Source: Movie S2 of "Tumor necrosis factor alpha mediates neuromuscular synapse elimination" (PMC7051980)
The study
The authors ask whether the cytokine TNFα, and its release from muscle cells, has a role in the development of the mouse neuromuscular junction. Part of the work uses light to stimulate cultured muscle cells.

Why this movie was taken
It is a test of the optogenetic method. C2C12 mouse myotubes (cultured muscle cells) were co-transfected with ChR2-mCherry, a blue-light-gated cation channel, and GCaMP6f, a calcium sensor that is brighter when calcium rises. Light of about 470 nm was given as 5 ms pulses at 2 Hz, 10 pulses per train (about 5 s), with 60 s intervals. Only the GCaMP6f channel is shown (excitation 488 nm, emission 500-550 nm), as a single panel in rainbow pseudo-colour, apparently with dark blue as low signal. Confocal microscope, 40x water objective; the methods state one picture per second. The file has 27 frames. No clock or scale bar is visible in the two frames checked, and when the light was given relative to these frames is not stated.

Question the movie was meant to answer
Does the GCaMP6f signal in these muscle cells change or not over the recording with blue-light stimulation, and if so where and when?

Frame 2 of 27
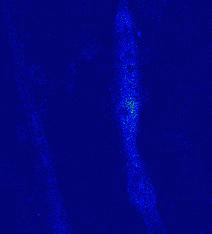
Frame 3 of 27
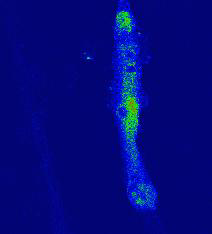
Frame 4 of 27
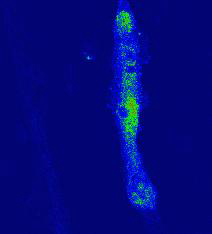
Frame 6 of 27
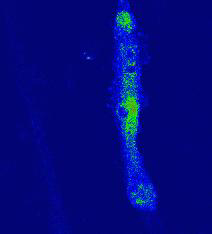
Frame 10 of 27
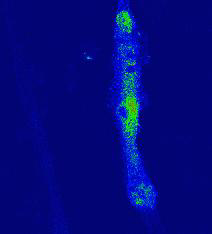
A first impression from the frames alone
The GCaMP6f rise stops at a fixed border inside what looks like one continuous myotube. Frames: at rest the swelling and tail are similarly dim and look continuous. From frame 3 the swelling is raised and the tail is not, and the border barely moves through frame 27. The notes' companion recording puts the edge of ChR2-mCherry bleaching at the same place. Established: opening ChR2 in a small area of other C2C12 myotubes raised calcium throughout the cell within 25 ms (PMC5593883, cited in the notes). Inference: the signal may be a light-made fluorophore change confined to the lit area, calcium held locally by a leak matched by removal at the edge, or two abutting cells rather than one.

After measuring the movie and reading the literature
Muscle-cell glow stops where the light stopped
In two of two light-stimulated muscle cells, one with a calcium sensor and one with a different green reporter, the lasting green glow ends where the blue light bleached the red channel tag, so the border is probably the edge of the light; a light-made dye change is the likeliest source of much of the glow, but this was not tested directly.

The tests that would settle the cause, ChR2-mCherry alone and a non-conducting ChR2-mCherry with GCaMP6f, cannot be run from these movies, and the images of Fig. S2 could not be opened. The paper's stated controls lean against a simple dye change. What follows is firm on the border and tentative on the cause.

A myotube is electrically excitable. If ChR2 opens in part of it, calcium should rise elsewhere too, as seen in C2C12 myotubes within 25 ms (PMC5593883). In Movie S2 the green rise instead stops at a line. Between frames 2 and 3 the swelling goes from 32.5 to 54.4 decoded units while the tail below does not rise (25.5 to 22.6). The border stays within about 1 px in 9 of 9 frames sampled, and the lit signal loses only 0.13% per frame.

What is the line? In Movie S1, the same cell, ChR2-mCherry falls to about 0.3 above it and keeps about 0.8 below it. The two edges lie 1-4 px apart. In a second cell (S3/S4) the reporter is TNFα-pHluorin, not a calcium sensor. Its step also ends at the bleach edge, column 199.9 against 198.8, inside one continuous myotube, where Fig. 1e draws the limit of the light. So in 2 of 2 cells the green rise is bounded by bleaching. The line is very probably the light edge.

Is the rise calcium? I favour a dye change tied to mCherry loss, about 65%. Green gain follows local loss after allowing for starting green, also away from the cell outline (partial r 0.81 and 0.78). In S4, pixels of equal starting mCherry gain more the more they bleached, in 4 of 4 bins. The cause could be a green product of mCherry or relief of energy transfer, known in fused pairs (PMC1995760); neither is shown. A similar blue-light artefact is known for R-GECO1 (PMC3586699).

Against this: YFP did not rise with ChR2-mCherry, nor pHluorin with RFP. Over the whole S2 cell, starting green predicts the gain almost as well (partial 0.43 against 0.54). The detached particle gains little in a wider box. Real TNFα release could explain S4. Local calcium, a missed short transient, or two cells in S2 are not excluded.

The paper reports the rise and the bleaching, and plots the confined rise for pHluorin; in the passages read it does not discuss their shared border in the GCaMP6f cell. One GCaMP6f cell was seen, so nothing is claimed about its 20-cell average.

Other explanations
1. Real calcium held in the lit zone (about 15%). For: ChR2 passes cations; the paper reads the rise as activity. Against: almost no decay, border fixed to about 1 px; PMC5593883 saw whole-cell transients from local light.
2. Two abutting cells (about 8% as main cause). For: dimmer, forked tail in S2. Against: bleaching is cut at nearly the same rows; S3/S4 shows the border inside one continuous myotube. Not excluded in S2; no membrane label.
3. Loss of energy transfer to mCherry alone (counted inside the best explanation). For: bleaching mCherry brightens a fused donor, E 38% (PMC1995760). Against: that allows about 1.6-fold (arithmetic), against about 2.8-fold here; but the scale is not linear and Fig. 1f plots about 1.33-fold for pHluorin. Open.
4. Short whole-cell calcium transient during the light plus a local dye change. Not excluded: Fig. 1f has no points within its 5 s light period; S2 has no clock. From frame 3 the tail shows no excess.
5. Focus, drift, splice (under 3%): drift 0.2 px or less.

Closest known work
Nearest opened: PMC5593883 (passages). ChR2-GFP C2C12 myotubes with Rhod-2; small lit areas gave calcium transients across the cell in under 25 ms, not in neighbours. Same cell type and local light; there the signal spreads.
PMC3586699 (opened, passages): blue light photoactivates R-GECO1 and can pass for ChR2-evoked calcium without ChR2-free controls. Same kind of artefact; different, red sensor, reversible within seconds.
PMC1995760 (opened, passages): mCherry bleaching brightens a fused yellow donor; blue light turns mKO green. Same kinds of photophysics; other proteins or fused pairs.
PMC4575167 (abstract opening only): GCaMP green-to-red under blue-green light; opposite direction.
PMC4650824 (abstract opening only): light evokes action potentials in channelrhodopsin C2C12 myotubes.
Left as new: only that, in this paper's movies, both green readouts follow the ChR2-mCherry bleach pattern (2 of 2 cells). It is a warning about a control, not new biology.

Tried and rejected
- Tail transient: none from frame 3; tail and left tube change together, so the creep is not read as calcium.
- Shared cell outline as the reason for the gain-loss correlation: tested by erosion and high-pass; it survives. Codec noise is not removed.
- Exact edge coincidence: not found, about 1-4 px apart in S2; in S4, edges fitted in single strips scatter (green 197-200, mCherry 197-205).
- Detached particle as strong evidence: weakened by the wider box. A particle in the unlit part of S4 falls 22.4 to 19.2 but has almost no mCherry (1.7), so it is a poor control.
- Spreading border: about 1 px in S2. S3/S4 widths rise 2.9 to 4.4 and 2.5 to 6.1, poorly constrained.
- Energy transfer as sole cause: not rejected.
- Fig. S2 images: not available.

